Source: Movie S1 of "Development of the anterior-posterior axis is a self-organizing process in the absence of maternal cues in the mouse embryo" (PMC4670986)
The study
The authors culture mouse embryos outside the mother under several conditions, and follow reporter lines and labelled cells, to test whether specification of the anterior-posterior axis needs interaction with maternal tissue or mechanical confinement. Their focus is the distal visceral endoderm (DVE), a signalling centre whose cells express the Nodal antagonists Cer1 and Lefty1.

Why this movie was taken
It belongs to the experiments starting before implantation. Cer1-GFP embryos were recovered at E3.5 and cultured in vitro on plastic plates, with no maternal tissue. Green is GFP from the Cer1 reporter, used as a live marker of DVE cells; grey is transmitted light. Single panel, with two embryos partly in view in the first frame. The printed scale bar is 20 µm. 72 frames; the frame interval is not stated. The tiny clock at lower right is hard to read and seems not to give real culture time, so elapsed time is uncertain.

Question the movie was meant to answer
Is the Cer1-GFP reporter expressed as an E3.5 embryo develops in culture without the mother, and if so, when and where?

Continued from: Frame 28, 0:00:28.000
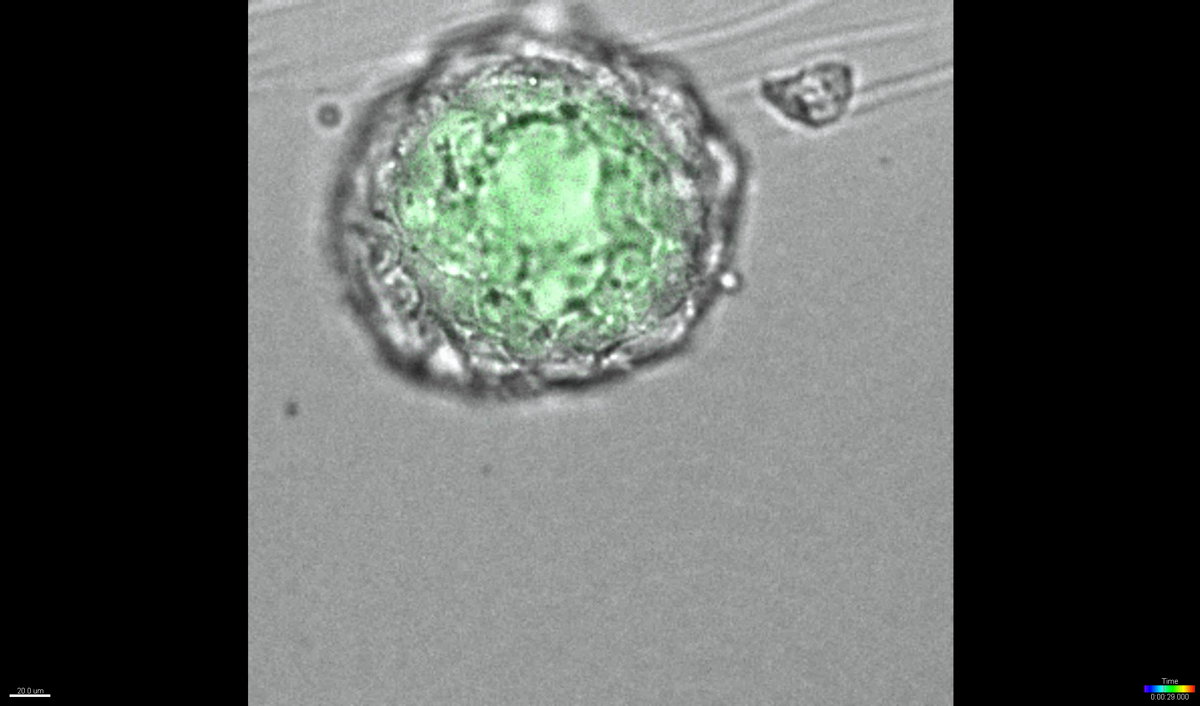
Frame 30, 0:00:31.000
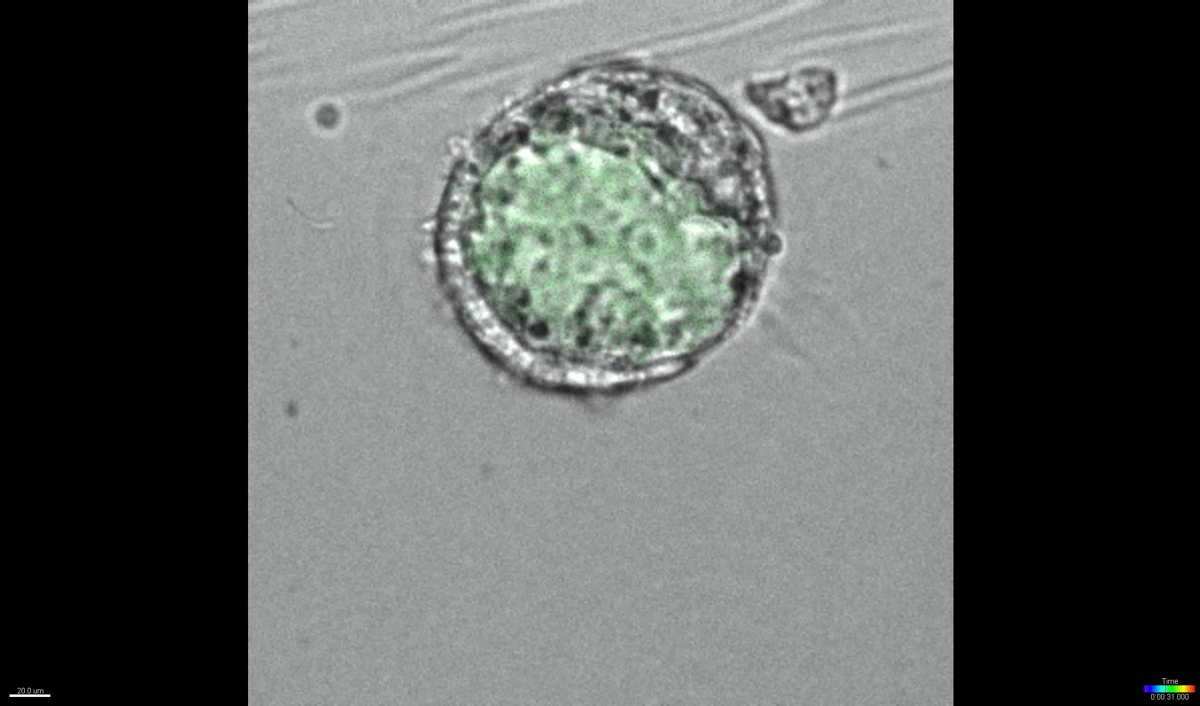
The blastocyst collapses again, its deepest contraction since the first one: after a slight further expansion it loses about a fifth of its width in one frame interval, which is roughly half its volume if it stays near-spherical. Trophectoderm contraction or a brief junction leak has probably expelled cavity fluid. The wall tightens from a scalloped outline into a smooth, sharply bounded ring, so the broadened rim was not outgrowth beginning. Fine spikes along the edge and faint strands beyond it could be retraction fibres from weak contacts with the plate, or only debris.

The smooth central zone gave way to rounded, cell-like outlines before the collapse, so it was at least partly an effect of orientation or focus. Cer1-GFP now looks dimmer but remains broad over pebbled material, while a granular cap on one side, perhaps inner cell mass, is largely negative. Loss of fluorescent fluid could explain the dimming, as could a focal change; the signal that remains may lie in cells. No DVE-like group appears.

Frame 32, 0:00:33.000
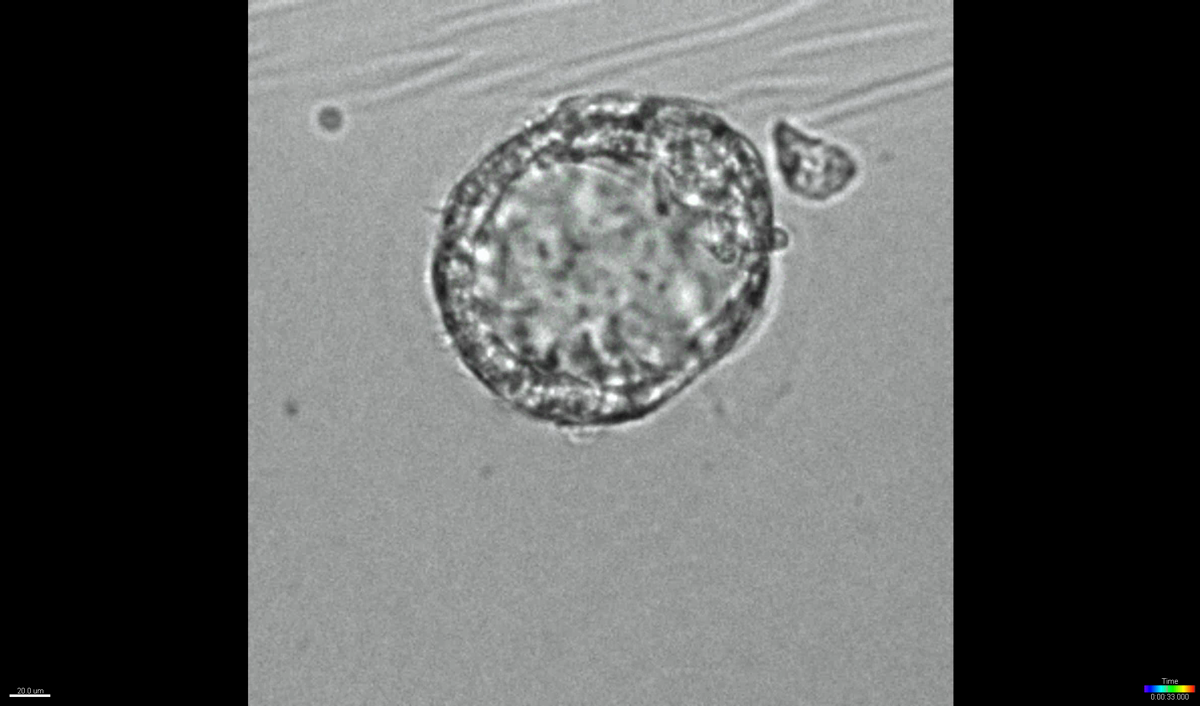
The blastocyst refills briefly and contracts again: it widens by about 8% in one interval, then loses that gain in the next. Its trophectoderm is therefore still pumping fluid and probably relaxing its seal or contracting. After contraction the rim appears as a thicker, granular layer around a clear inner boundary, consistent with wall cells shortening and thickening, and a granular cluster against one side is probably inner cell mass.

The Cer1-GFP channel persists through the refill, slightly dimmer, then fades almost completely in the same interval as the contraction. Switching off the promoter could not do this so fast unless frames are many hours apart, because GFP is long-lived. Leakage of fluorescent cavity fluid fits the timing, but the deeper collapse before it only halved the signal, and this smaller one should expel perhaps a quarter of the volume. The wall and inner cell mass stay about equally sharp across the loss, so a large focal shift is unlikely and a change in fluorescence detection is a serious possibility. This loss is not evidence that Cer1 expression ended. No outgrowth appears.

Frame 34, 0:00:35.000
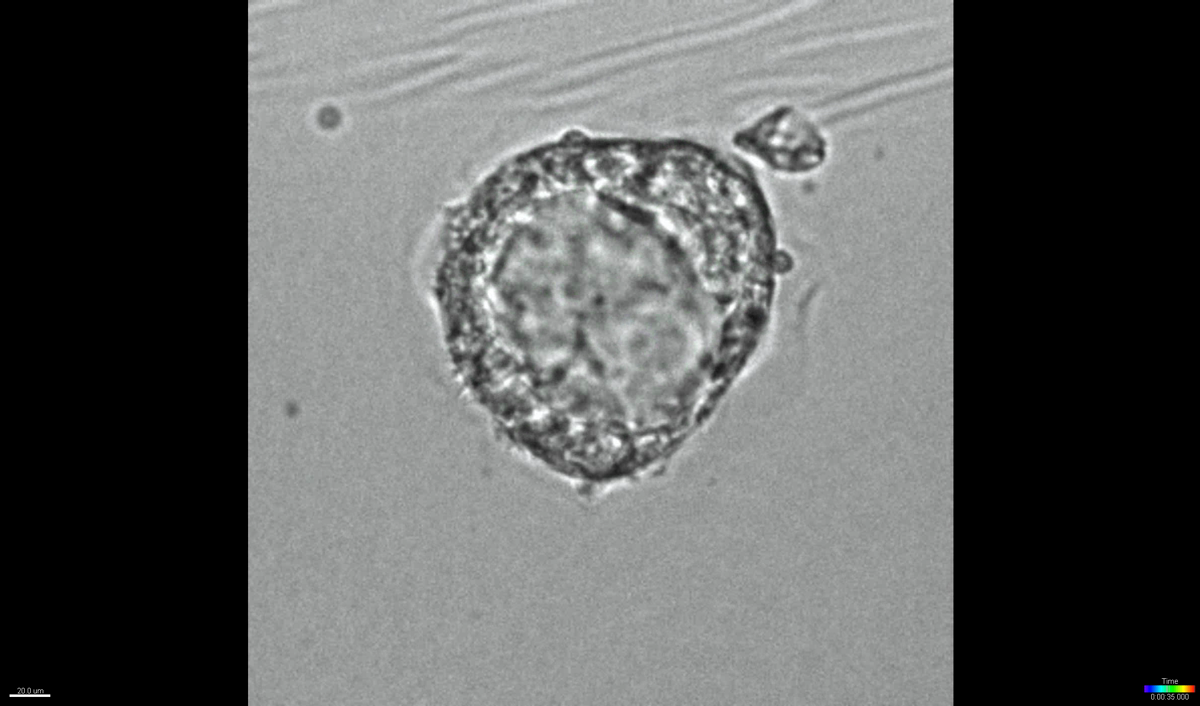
The blastocyst holds its volume with no collapse, while its trophectoderm becomes less even and may be starting to make protrusions. The embryo lengthens slightly and tapers at one end. Its wall thickens into coarse, granular material on the side away from the inner cell mass, where fine spikes and a thin, translucent fringe now project. These could be filopodia and a first lamella from trophectoderm cells becoming adhesive, as in blastocyst outgrowth, but debris or blebs would look similar. The whole embryo still shifts, so any attachment is not yet firm.

The probable inner cell mass changes from an irregular cluster into a crescent against the wall, with a smoother border facing the cavity. Primitive endoderm could be forming an epithelium there, although a slight turn could give the same profile. A large, faint rounded outline across the cavity is probably a flattened trophectoderm cell seen face-on.

Cer1-GFP remains undetectable, even along the crescent, so no DVE-like group can be identified; the earlier caution about focus or detection still applies.

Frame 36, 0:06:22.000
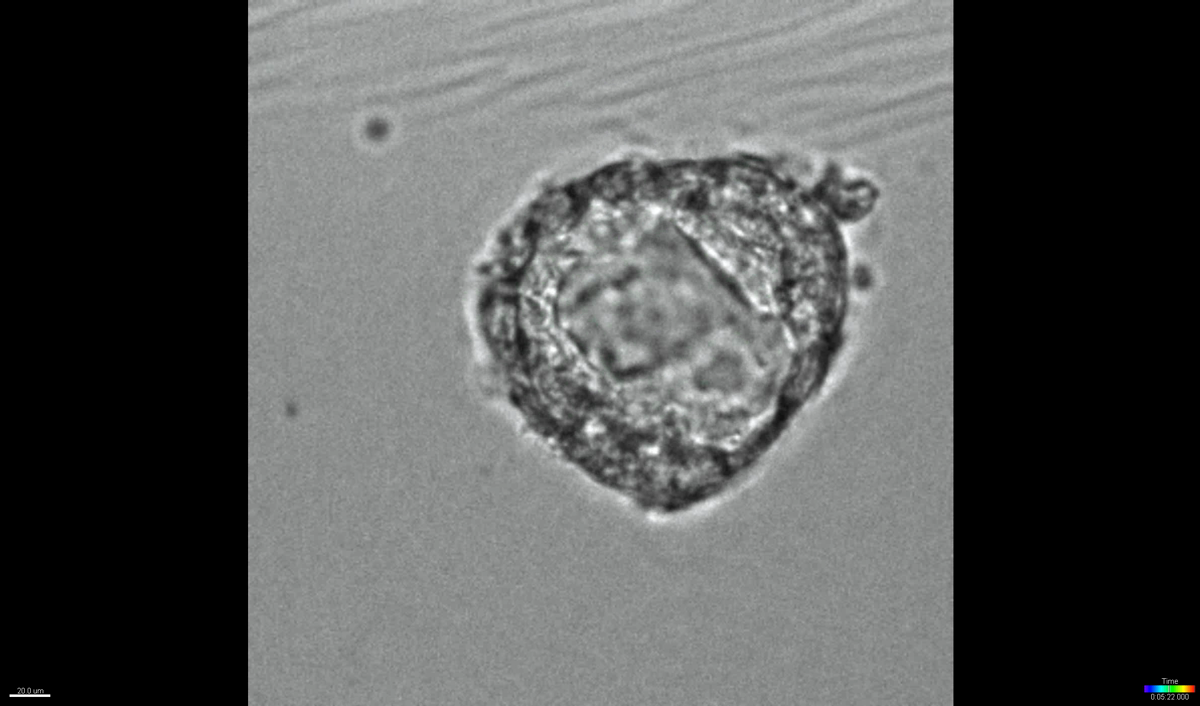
The blastocyst expands by nearly a tenth, then holds that width while its wall thickens, so trophectoderm pumping continues. Between the last two frames the on-screen clock jumps from 0:00:36 to 0:05:22, and the field, focus and illumination change, so the recording was interrupted and the thickening may have taken longer than one usual interval. The clear cavity narrows inside a granular, partly double-layered rim opposite the inner cell mass. Trophectoderm cells may be enlarging there, or primitive endoderm derivatives may be spreading along its inner face as parietal endoderm, but no migrating cell can be followed and the new focal plane could look similar.

The probable inner cell mass first bulges as a rounded lobe, then becomes a wedge with a straight, sharp border facing the cavity. That fits an epithelium forming there, possibly primitive endoderm. The embryo keeps its orientation and moves by the same amount as the scratches on the plate, so this shift is the field moving, and the embryo may already be attached. A stray, angular body that lay on the plate nearby now touches the wall beside the inner cell mass. The fine spikes are less distinct and no outgrowth extends. Cer1-GFP remains undetectable.

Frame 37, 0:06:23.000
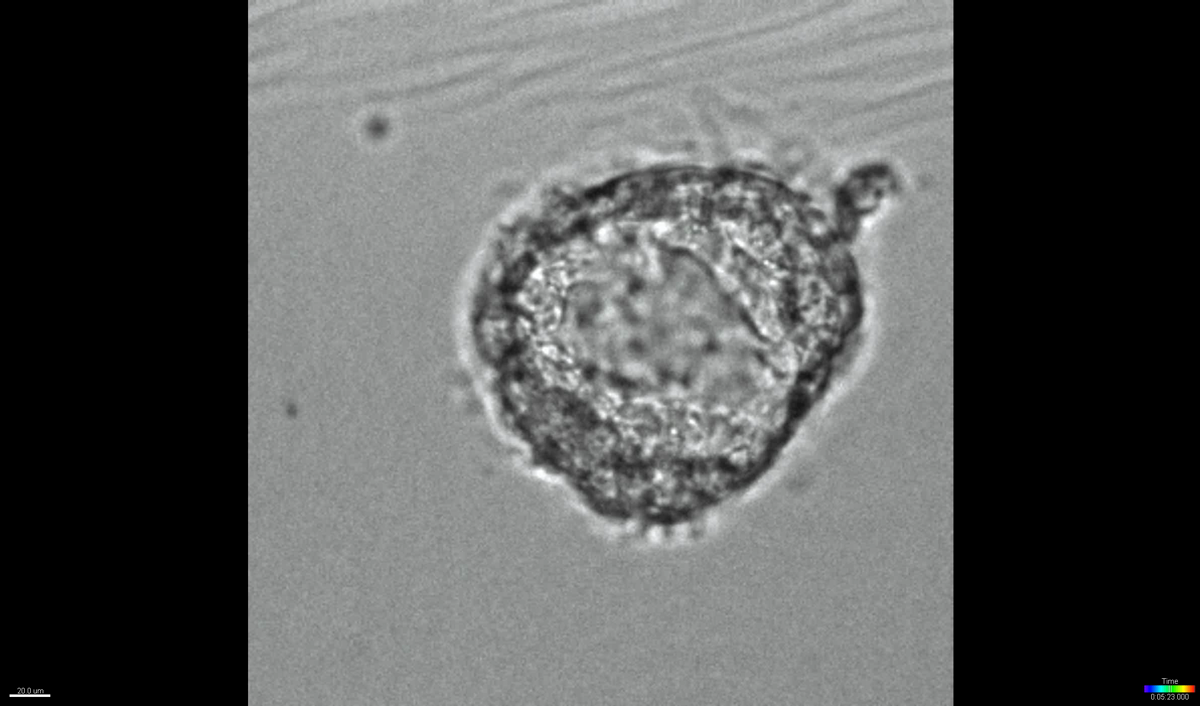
The trophectoderm is becoming more active at its surface, though it has not begun to spread on the plate. At the tapered end, the wall rounds into a broader lobe fringed with short, bead-like projections, and faint strands appear beyond another side. Early adhesive protrusions would look like this, but so would blebs or debris coming into focus. The embryo widens only about 3%, with no collapse, so its seal probably holds. The stray body touching the wall near the inner cell mass now looks rounded, on a thick stalk. It lay on the plate as a separate object before the embryo reached it, so it is not a bleb or a cell pushed out here; its stalk may be its own edge seen sideways, or trophectoderm sticking to it.

The straight inner cell mass border bows toward the cavity, and a second line appears behind it. This is compatible with a surface epithelium, probably primitive endoderm, over deeper cells, although a slight tilt could add that line. Granular material still thickens the opposite wall. Cer1-GFP remains undetectable, so nothing marks a DVE.

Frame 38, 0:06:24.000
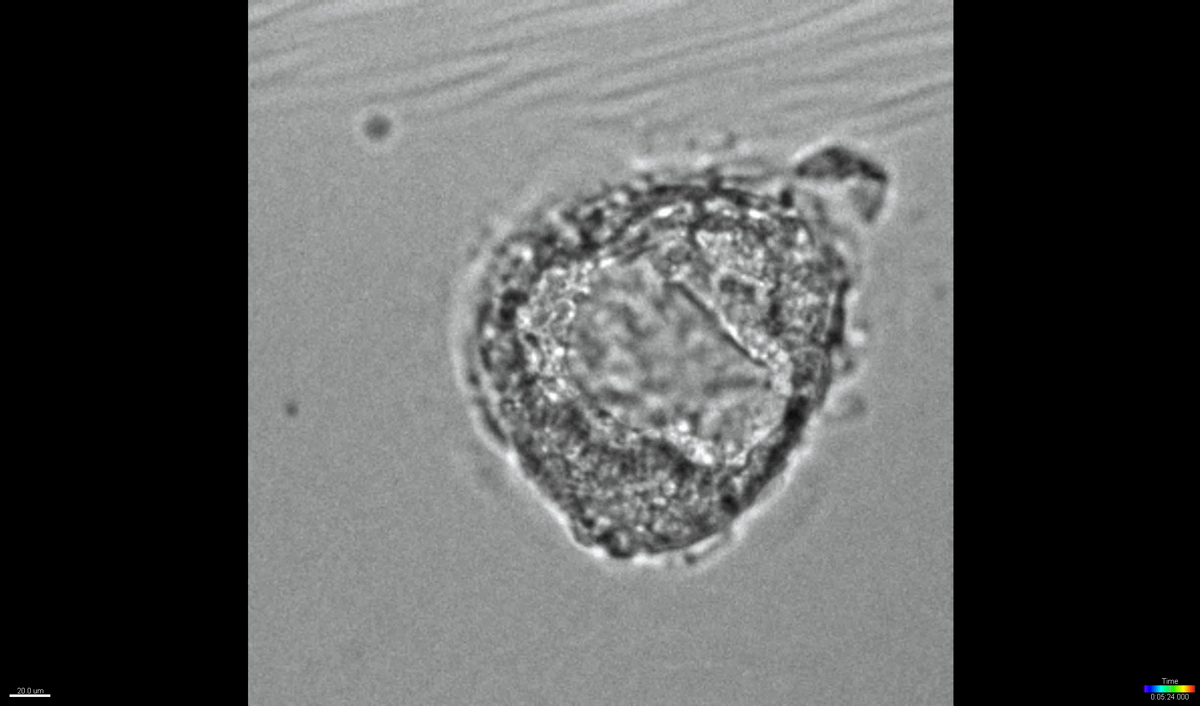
The trophectoderm is starting to advance opposite the inner cell mass: the lobe there extends by about 6% of the embryo's length while its bead-like fringe largely gives way to a smoother edge. Its cells are probably enlarging or moving outward, since dense granular material fills the added space while the cavity does not widen. No broad sheet has spread, so this is at most the beginning of outgrowth, and flattening of the embryo could contribute. The stray body beside the wall turns to show an angular, wedge-like face and hangs on by thin strands at most. Because it was on the plate before the embryo touched it, this shape is the body turning over and is no sign of a spreading trophoblast cell.

The inner cell mass border straightens again and sharpens, so its earlier bowing was not a lasting advance into the cavity. A stable, taut edge still fits primitive endoderm epithelium, but that identity remains unproven. Cer1-GFP is undetectable there and elsewhere.

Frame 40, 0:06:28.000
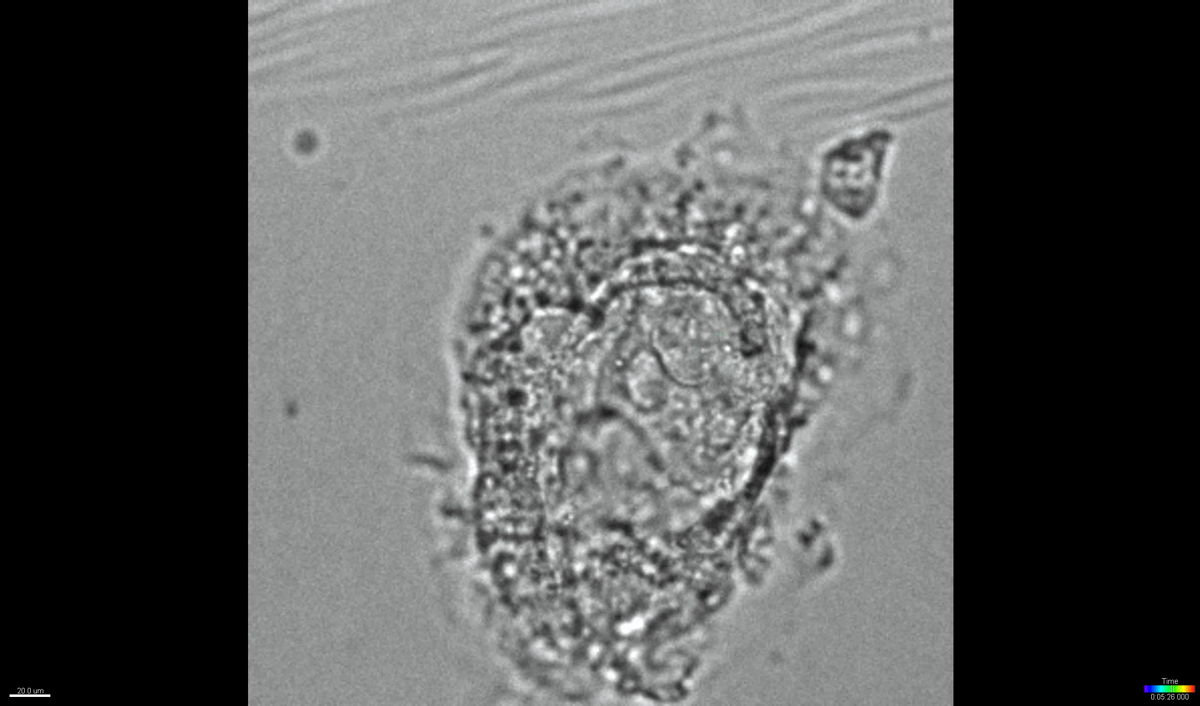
The trophectoderm has begun outgrowth: its cells are spreading from the blastocyst wall over the plate, as trophoblast does when it turns adhesive and invasive around implantation. The lobe opposite the inner cell mass advances by at least 70 µm over two frame intervals and reaches the limit of view, and the smooth wall on the other side loosens into a broad, granular apron with ragged, spiky edges. The embryo lengthens by about half while hardly widening, so refilling alone cannot explain this.

The probable inner cell mass now bulges far into the shrinking cavity as a rounded mass under a double-lined arch. Proliferation and flattening of the embryo onto the plate could both contribute. Curved lines inside it may be tissue boundaries or an early cleft, but no lumen is proven. The straight border I called stable has gone. The stray body lies apart from the wall again and keeps its compact shape while the trophoblast spreads beside it. Cer1-GFP is still not convincingly detectable.

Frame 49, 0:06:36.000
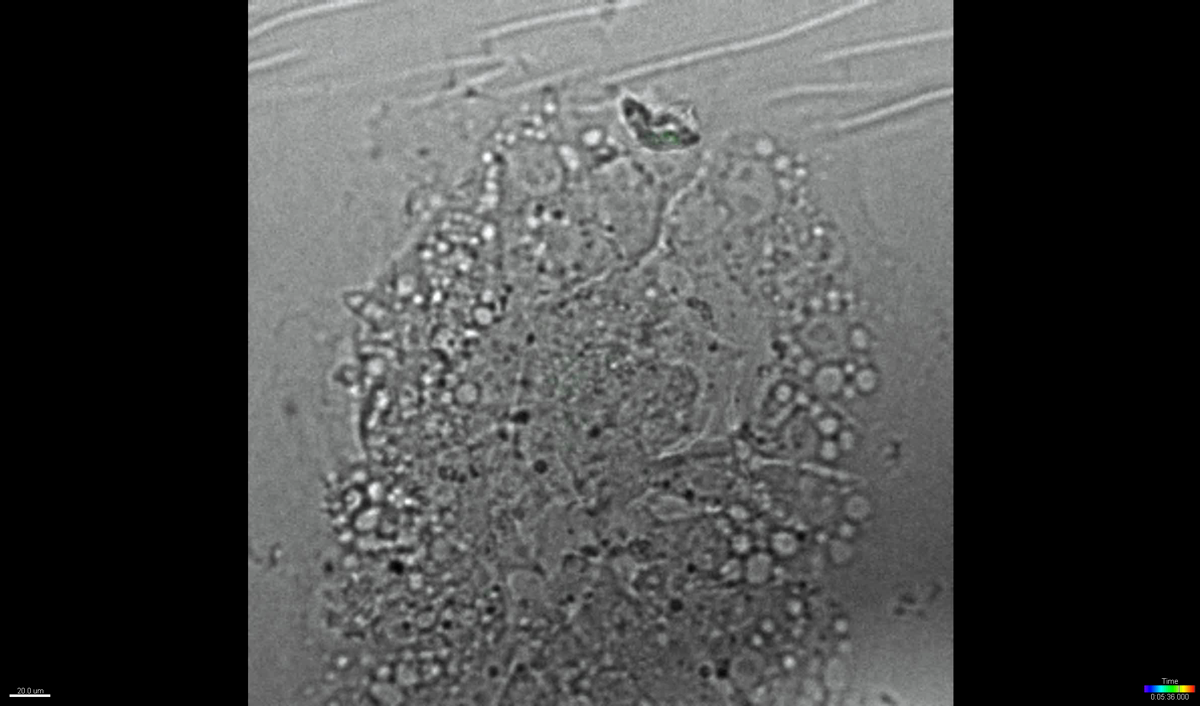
The trophectoderm now forms a broad outgrowth, and the blastocyst flattens onto the plate as its wall cells spread. The embryo widens by roughly 45%, mostly early in this interval and then more slowly. Large pale, rounded outlines with dark spots in the spread layer are probably nuclei of trophoblast cells becoming giant cells, which in other work replicate DNA without dividing. Refractile globules multiply and enlarge around the margin; they may be lipid droplets or phagocytic vacuoles, although surface blebs are possible.

The dark arch over the inner cell mass thins to a fine line and the mass loses its clear border, probably because surrounding cells pull it flat. A smooth, pale zone with sharp edges opens along one side of the mass, and ridges that converge at its corner look like cell edges or folds under tension.

Faint specks in the Cer1-GFP channel recur at nearly the same place in the central mass over the last four frames, so random noise is unlikely and renewed expression is possible. The stray body shows clear signal only in the last of these frames, so autofluorescence remains an alternative, and no DVE-like cluster exists.

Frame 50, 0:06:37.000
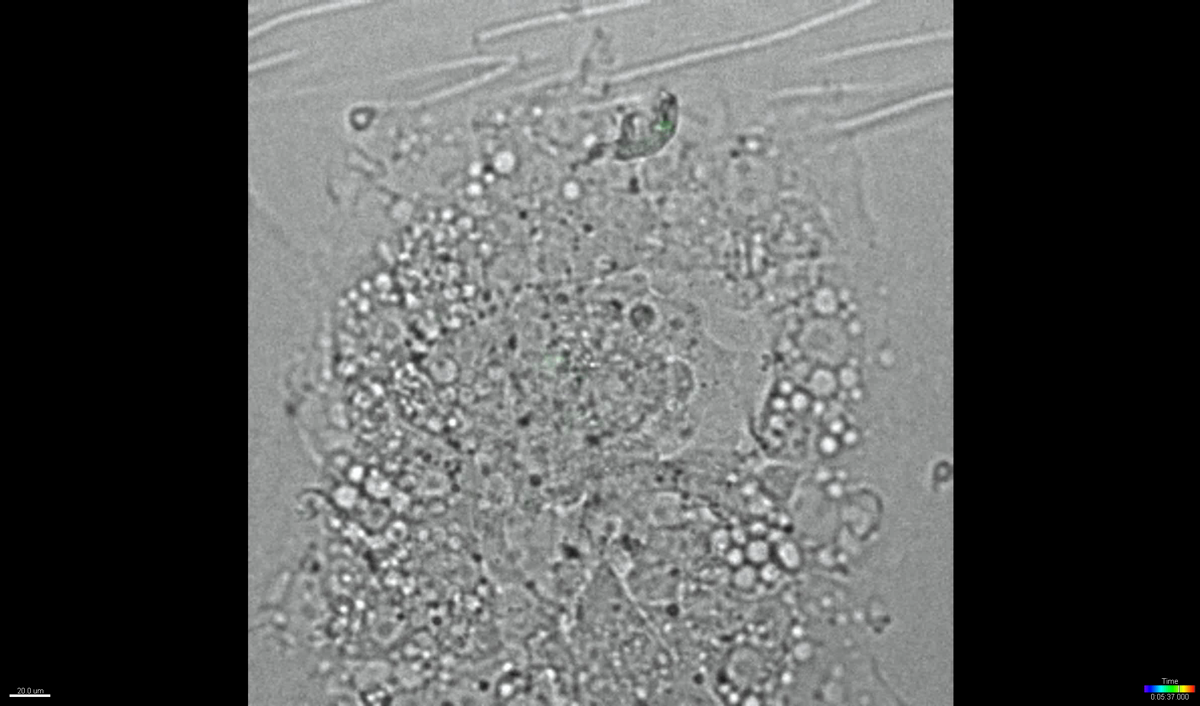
The trophoblast sheet is remodelling its cell contacts while its overall spread changes little. The long ridges that converged beside the central mass have largely gone, and a new forked line appears among cells further along the outgrowth. These were therefore probably temporary cell edges or folds under tension, though focus contributes. The smooth, pale zone between the central mass and one margin persists. It is nearly as featureless as bare plate and sharply bounded, so it is probably a gap between cells or residual fluid space, although very thin cytoplasm would look similar. Refractile globules stay clustered around the margin, some inside faint cell outlines, which favours lipid droplets or vacuoles. A thin-walled bulge at the edge looks more like a bleb.

The granular central mass, probably derived from inner cell mass, keeps a curved border on one side. A very faint patch in the Cer1-GFP channel persists over it near the earlier specks, making weak reporter expression possible. The stray body has turned and still carries brighter signal, so autofluorescence remains a serious alternative. No DVE-like cluster is established.

